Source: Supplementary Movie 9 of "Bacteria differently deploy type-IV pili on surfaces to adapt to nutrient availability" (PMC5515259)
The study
The authors track single Pseudomonas aeruginosa bacteria moving on glass in flow cells with type-IV pili (retractable surface filaments), sort them into motility types, and ask how these relate to nutrients and to FimX, a protein needed for pilus assembly.

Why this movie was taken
It is one of a set showing RFP-tagged FimX in an example cell of each motility type. The strain is probably the fimX deletion mutant carrying a FimX fusion plasmid; the medium for this clip is not stated. Top left: overlay of brightfield (grey) and spinning-disk confocal fluorescence (red, tagged FimX); the yellow line is probably the path of the tracked leading pole. Top right: symmetry parameter beta, (lead - trail)/(lead + trail) of the FimX intensities at the two poles; 0 means equal, 1 means all at the leading pole. Bottom left: FimX fluorescence intensity. Time axes run from 0 to about 900 s; 90 frames, so about 10 s apart (inferred). No scale bar.

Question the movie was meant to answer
Where is FimX within this cell over time, and how does the cell move meanwhile?

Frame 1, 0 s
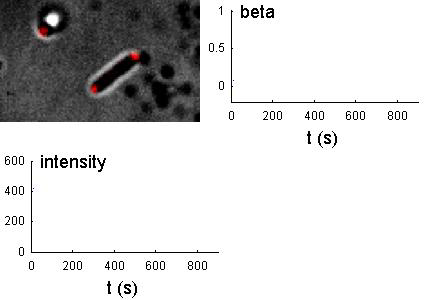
The tracked cell is a Pseudomonas aeruginosa rod lying flat on the glass, with FimX gathered in a compact focus at each pole and little along the body between them. From other work, type-IV pili are built mainly at the poles: the ATPase PilB polymerises pilin into a filament, the tip sticks to the surface, and PilT-driven retraction pulls the cell along. FimX binds cyclic-di-GMP and promotes assembly, probably by acting with PilB, so a polar focus marks a likely site of pilus assembly but does not show a pilus, which is invisible here.

At the start, FimX is shared almost evenly: beta sits just above 0, and the first intensity point is near 400. If pili form at both ends, their pulls could oppose each other and hold the cell in place; if one pole dominates, the cell should travel that way. A single frame cannot tell which, and no track has been drawn yet. An even split could also reflect a long cell that has equipped both poles before division, though no constriction is visible.

The neighbour, with a very bright centre and FimX seen at one end, is probably tilted off the glass, so its second pole may be out of focus.

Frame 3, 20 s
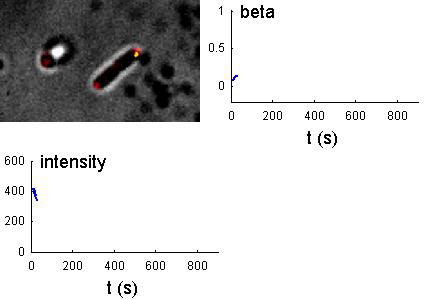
The tracked cell begins a small swing, its leading pole turning about 3° away from the dark spots while the body shifts by less than a tenth of its length in 20 s and FimX stays at both poles. The track now identifies the leading pole as the one beside those spots. The shift is hard to call crawling: the dark spots hold their place, but a round object at the far edge creeps the same way as the cell, so if the spots lie in the optics part of the shift is stage drift. The turn cannot be drift.

Beta rises only from about 0.08 to 0.14, a slight excess of FimX at the leading pole. Two armed poles with a weak off-axis pull would fit, but opposing pili cannot be separated from few active pili or strong adhesion of the body.

The intensity falls from about 415 to 345. Bleaching, focus or measurement noise are all likelier than FimX being lost so fast. The neighbour's focus dims too, but that cell is changing its tilt, so its dimming does not settle which.

The neighbour shifts about half the tracked cell's length, mostly in the first 10 s, then leans a different way. It is probably held near one end, and pili or flow could be moving it.

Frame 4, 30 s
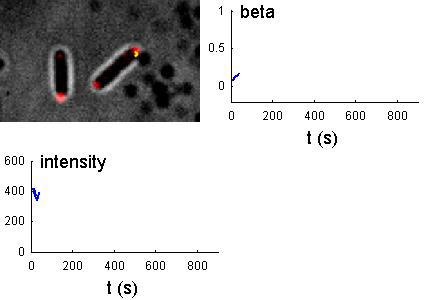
The tracked cell stays almost in place on the glass, its leading pole turning another degree or two away from the dark spots, with FimX still concentrated at both poles. Beta creeps up only to about 0.17, so the leading-pole excess remains slight and has not produced a clear advance. Its intensity recovers from about 345 to 390; bleaching would not normally reverse like this, so focus or measurement noise best explains the earlier dip.

The neighbour drops from its tilted posture and lies flat within 10 s, supporting the earlier reading that it was tilted. Both its poles can now be compared: one carries a strong FimX focus, the other only a faint one, a much more lopsided distribution than in the tracked cell. The strong pole may be the one previously raised out of focus, but this 10 s gap does not allow the poles to be matched. Pilus retraction could have pulled the cell down; flow or passive tipping followed by body adhesion could do the same.

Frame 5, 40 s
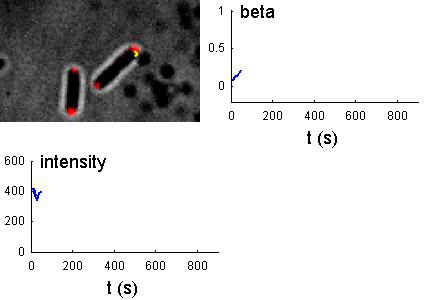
The neighbour, though lying flat, is still mobile: in 10 s it slides about 0.4 of its length across the glass, turning only slightly and ending close to the tracked cell's trailing pole. Its strong FimX pole is on the forward side, but the body goes roughly as far sideways as lengthwise, so one pilus pulling straight along its axis would not explain the path. Oblique pili, pili at both poles, or flow acting on a loosely attached cell all remain possible.

Its weaker pole now shows a distinct FimX focus, so its strong asymmetry 10 s ago was partly temporary. A pole settling into the focal plane would explain this, as would FimX recruitment.

The tracked cell does not travel, but it has now swung its leading pole about 6° away from the dark spots since the start, in small steps of the same sense. FimX stays at both poles, beta reaches about 0.2 and intensity holds near 390. A slow turn without advance fits a sideways pull at the leading pole while the rear is held by its own pili or by firm adhesion; passive turning is possible.

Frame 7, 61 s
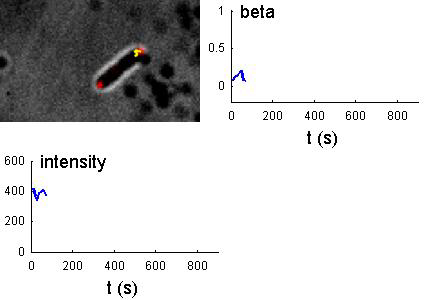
The tracked cell undoes its first swing: within 20 s its leading pole turns about 5° back toward the adjacent dark spot, mostly in the last 10 s, with a FimX focus still at each pole. The body also shifts by less than a tenth of its length, but no more than the round object at the far edge, so that part is probably stage drift. Beta has dropped from about 0.2 to between 0.05 and 0.1, so the leading-pole bias did not last and may have been measurement noise. A slow swing out followed by a quicker return could be one pilus pulling the leading pole aside and then releasing, or a second pilus pulling the other way; flow on a loosely held end could also do it.

The neighbour slides about 0.4 of its length, with its strong FimX pole ahead, and turns about 17° as it goes, then leaves the view within another 10 s. The middle of the cell moves close to its axis, which fits pulling from the FimX-rich pole better than its earlier oblique slide, but the turn means another force also acts, and flow or detachment could explain its exit.

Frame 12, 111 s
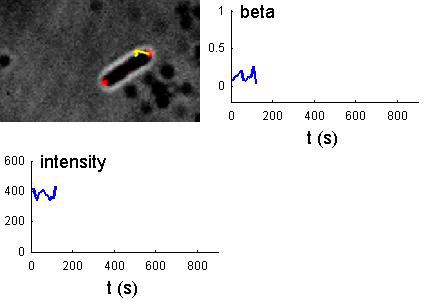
The tracked cell keeps turning rather than crawling: over 50 s its leading pole swings a further 7° or so in the same direction, over the site of the adjacent dark spot, faster in the first 20 s and then more slowly. It looks as if it also creeps forward by about a tenth of its length, but the round object at the far edge moves the same way by roughly two thirds as much, so only a few hundredths of a length are left as real advance, mostly in the first 30 s. The leading pole travels much farther than the trailing one, so the cell is rotating about its rear. A weak pull by a pilus at an angle to the body, with the trailing pole held by adhesion or its own pili, would fit; flow on a loosely held front end remains possible.

FimX stays at both poles throughout. Beta holds near 0.13 during most of the movement, reaches about 0.26 only as it slows, then drops to about 0.05 as the trailing focus brightens. The turn therefore did not need a strong FimX bias. Intensity dips to about 345 and ends near 430, its highest value so far, further evidence against bleaching as the cause of the dips.

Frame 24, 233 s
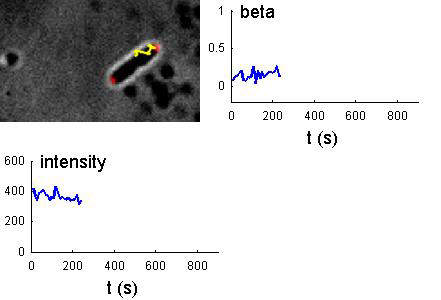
The tracked cell swings about its trailing end without travelling, and its turn reverses. Between 111 and 202 s its leading pole swings away from the dark spots, pivoting the rod about 13° with a brief hesitation near 182 s; between 212 and 222 s it snaps roughly 7° back. A slow sideways pull followed by a faster recoil would fit one pilus retracting until it, or an opposing attachment, lets go. Passive swinging on a loosely held end is also possible.

The trailing pole and the round object at the far side shift together by about 0.14 cell length, while the dark spots stay fixed. The simplest reading is that the spots are dirt in the optics and the glass is drifting, so the rear of this cell is in fact stuck to the glass; drift cannot explain the pivoting. Most of the apparent creep since the start, though not the turning, matches this drift too.

FimX stays at both poles. Beta stays mostly between 0.1 and 0.2, peaks near 0.26 just before the swing back, then falls to about 0.14; a similar earlier peak preceded no such recoil, so I would not link them. Intensity sinks to about 320–340, so slow bleaching beneath the noise becomes plausible.

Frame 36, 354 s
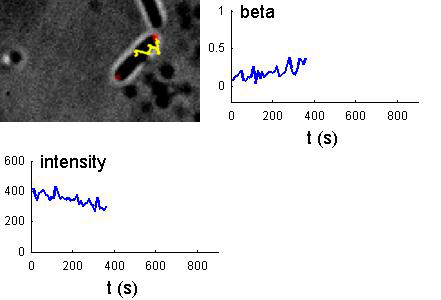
The tracked cell keeps pivoting about its trailing end, making almost no headway. Its leading pole swings about 8° toward the dark spots by 253 s, stays there until 273 s, returns by 293 s, moves about 6° further away by 324 s, slips back 5° by 344 s and then jumps about 8° away by 354 s. The trailing pole shifts little more than the small distant object. Trailing-end adhesion or a trailing pilus could anchor the cell while pili, or flow, turn the freer end.

FimX remains at both poles but favours the leading one more: beta peaks near 0.38 before the return swing, drops to 0.15, then reaches about 0.37. Two return swings have now followed a beta peak, which is suggestive at most. Intensity falls unevenly to about 300, consistent with bleaching.

A second cell arrives end-first and meets the leading pole by about 344 s, with a weak FimX signal at its near end in only some frames (313 s, for example). The earlier swings came before contact, but the last jump happened during it, so this jump may be a push or pilus pull between the cells. In other work P. aeruginosa cells often turn when they collide (PMC11868832).

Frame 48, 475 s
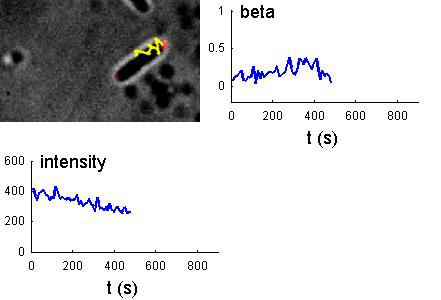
The tracked cell rocks about its trailing end, at first in step with the second cell. Until about 394 s the two ends stay in near contact: the leading pole swings about 6° toward the dark spots by 384 s, the neighbour's end advances with it, and both move back by 394 s. Pushing, or a tether such as a pilus between them, would explain this joint movement, as could independent motion.

The second cell then withdraws, clearly apart by about 415–435 s. The leading pole, by now its farthest from the spots, swings about 8° toward them by 445 s, returns, and then swings about 13° toward them by 475 s, while its trailing pole hardly moves. Rocking without contact supports the anchored-end reading: leading-pole pili catching, retracting and releasing, or passive rocking. The neighbour is then about half a cell length away, still within reach of pili, which in other work extend up to about 6.5 µm (PMC11868832). Its near end shows a FimX focus at 435 and 455 s.

Beta returns to about 0.37 near 404 s, then falls to about 0.05 as the largest swing occurs, weakening the suggested link with beta peaks. The leading focus still looks clearly brighter than the trailing one then but sits at the outline's edge, so beta probably undercounts it. Intensity declines to about 260, consistent with bleaching.

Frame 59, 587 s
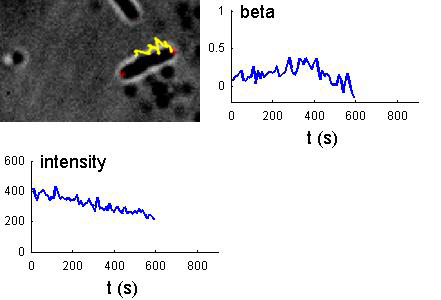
The tracked cell keeps rocking on its trailing end, and its plotted FimX balance tips toward that end for the first time. The leading pole swings about 4° toward the dark spots, returns by 516–526 s, then swings about 12° toward them by 556 s, slips back about 3°, and swings some 5° further by 576–587 s. The trailing pole slides forward by under a tenth of the cell length between about 475 and 530 s, while the small distant object barely moves, so this is a rare real slip; it then holds again. Stepwise turning fits separate pilus pulls at the freer pole, each followed by a pause or partial release, though intermittent passive slipping would look similar.

Beta dips to about −0.07 at 536 s, recovers to 0.17 as the first swing ends, then falls to about −0.14. The leading focus again lies at the outline's edge at 587 s, so undercounting or defocus may exaggerate or even produce the apparent move toward the trailing pole. Either way, both poles remain armed, and the more mobile pole need not hold more FimX. Intensity falls to about 220, consistent with continued bleaching.

The second cell turns and stays roughly half a cell length or more away, so direct contact is not driving this rocking, although pili could span that gap.

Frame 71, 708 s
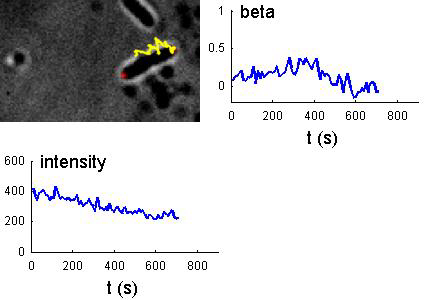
The tracked cell quiets down, with its trailing pole still anchored and FimX near balance. Its leading pole drifts slightly toward the dark spots until about 627 s, swings back by roughly 5° by 647 s and then makes only smaller adjustments, with no net advance. The weaker rocking could mean fewer productive pilus pulls, opposing pulls in balance or a firmer hold of the body on the glass.

Beta climbs from about −0.15 to 0, then wavers between roughly −0.08 and 0.06. The trailing-pole bias at 587 s was therefore brief, which favours measurement or focus effects over lasting FimX relocation. The quieting comes without loss of FimX from either pole, so FimX foci alone do not predict movement. Intensity stops falling, rising from about 220 to 275 before returning to 225, so bleaching alone does not describe this stretch.

The second cell turns first one way and then back as it advances toward the leading pole. It still makes no contact at 708 s, so its own motility, by pili or flow, proceeds while the tracked cell stays put.

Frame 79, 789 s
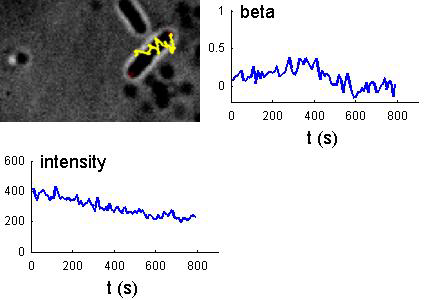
The tracked cell's quiet spell ends with its largest turn so far: the leading pole swings about 20° away from the dark spots and toward the second cell, quickly at first and then steadily, without reversing up to 789 s. Such a sustained turn would suit repeated pilus pulls in one direction, though flow on a loosely held body is possible. The trailing pole also slips, by a little over a twentieth of the cell's length beyond what the distant object moves, so the rear hold yields somewhat rather than acting as a fixed pivot.

FimX remains at both poles, with beta wavering between about −0.11 and 0.1, so a large turn needs no sustained bias. Intensity stays near 200–250.

The second cell first backs off slightly, to about 748 s, when FimX is visible at its near end, and then advances on the tracked cell's flank until the two nearly touch at 789 s. The turn started while the cells were still about 0.4 cell length apart and the neighbour was withdrawing, so contact did not start it. A pilus could span such a gap, so a pull between the two cells is possible but nothing here reports it.

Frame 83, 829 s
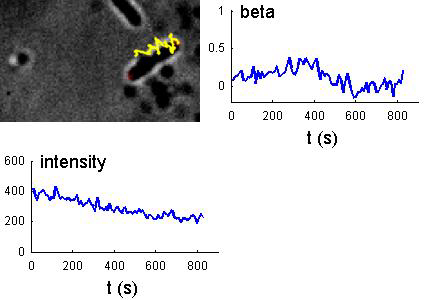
The tracked cell gives back rather more than half of its last large turn. Its leading pole swings about 12° toward the dark spots and away from the second cell, fastest in the 10 s to 799 s and then more and more slowly, while the trailing pole barely shifts and so seems to hold again. A fast return that decays after a slower turn fits release of a pilus or other tether that had held the leading pole over, though a new pull toward the spots or passive swinging could look the same.

The second cell stays close, with faint FimX at its far end, until it backs away after 809 s. Its withdrawal follows most of the swing and so did not start it, although a broken pilus link between the cells remains possible.

FimX stays at both poles of the tracked cell. Beta is near 0 during the fast swing and reaches about 0.2 only at 829 s, after the cell has settled. This weakens the idea that swings toward the spots go with dips in beta. Intensity fluctuates around 195–255 without a clear trend.

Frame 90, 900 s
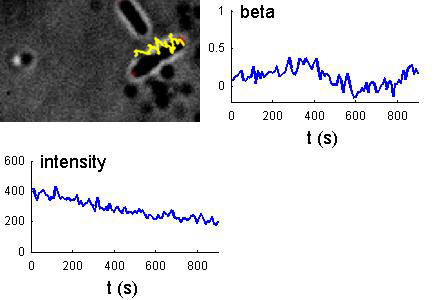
The tracked cell ends as it has spent most of the movie, armed with FimX at both poles and going almost nowhere. Its leading pole creeps a few degrees away from the dark spots until about 870 s, swings roughly 7° toward them by 880 s, then returns about halfway. The small remaining forward shift matches that of the distant object, so it is stage drift. A brief pilus pull and partial release at the freer pole, or passive rocking, would fit.

Beta rises to about 0.28 just before this swing and ends near 0.18, a modest leading-pole bias that again brings no clear advance. Intensity fluctuates between about 180 and 235.

The second cell approaches again, mainly after 849 s, with FimX visible at its near end at 890 s and its far end at 900 s.

Over 15 minutes the leading pole zigzags to about 0.8 cell length from its start, but roughly three fifths of this is drift; the trailing pole has really moved only about 0.2 length. The poles also end some 5–9% farther apart, probably slow growth. Two FimX-bearing poles therefore accompany pivoting with little net travel, as expected if opposing pili compete, but firm adhesion is not excluded. In other work too, FimX sits at both poles in most stationary cells and gathers at the leading pole in most moving ones (PMC5595344).

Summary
From other work, *Pseudomonas aeruginosa* moves over glass by building pili at its poles, attaching them and retracting them; FimX helps assemble pili, so polar FimX marks likely assembly sites. The tracked rod kept FimX at both poles throughout and wiggled from the start: its leading end swung by about 5–15° one way and the other about a nearly stationary trailing end. It quieted between about 590 and 708 s, turned about 20° by 789 s with slight rear slip, then swung rather more than halfway back by 829 s. Pilus pulls at two competing poles could explain this, as could a stuck rear end with pulls only at the front; pili are not visible. Purely passive rocking looks less likely, because the authors' companion cell without pilin (and without a flagellum) turns only about 4° in 1500 s, though that is one cell. Plotted beta ranged from about 0.38 to −0.15. Total FimX signal roughly halved, probably mainly by bleaching. Stage drift, seen in the small distant object, accounts for about three fifths of the leading pole's net shift and most of the early apparent creep.

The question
Where FimX sits is answered clearly: it forms foci at both poles, with little along the body (0, 40 and 354 s). Foci are weaker later, and the leading one is faint at 708 s. Beta starts near 0.1, favours the leading pole most at about 270–410 s, is slightly negative near 590 and 780 s, and ends near 0.18. Movement is also clear in kind: the cell pivots and makes little headway (354, 708 and 900 s), its trailing pole moving only about 0.2 cell length over the glass in 15 minutes. Whether shared FimX causes this weak travel is only partly addressed. The companion clips agree: a crawling cell with beta near 0.65 travels about three cell lengths in a similar time, and a stalled cell shows almost no FimX. Published counts of stationary and moving cells agree too (PMC5595344). All of this is correlation, without visible pili.

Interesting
1. The polar balance wanders over minutes, from leading bias (about 270–410 s) to slight trailing bias (about 590 s) and back (about 870 s). FimX may exchange between poles, or a swinging pole may leave focus or the measured area: at 475 s the leading focus is visibly the brighter although plotted beta is near 0. Low confidence; photoconvert FimX at one pole and image z-stacks.

2. The trailing end mostly acts as a pivot although both poles carry FimX. Equal FimX may hide unequal pilus activity or adhesion. The pivoting is fairly certain, its cause is not; label pili, stop the flow, and compare more cells lacking pilin alone or the retraction motor PilT.

3. A second cell meets the leading pole (about 344–394 s), when the two ends move together; it withdraws, nears the flank (789 s), backs off and approaches again (900 s). Pushing, pili or other tethers might link the cells, or it may wander independently. Collisions often turn *P. aeruginosa* cells in other work (PMC11868832). Low confidence; label pili and compare approach and withdrawal statistics with isolated cells and with pilus-less neighbours.

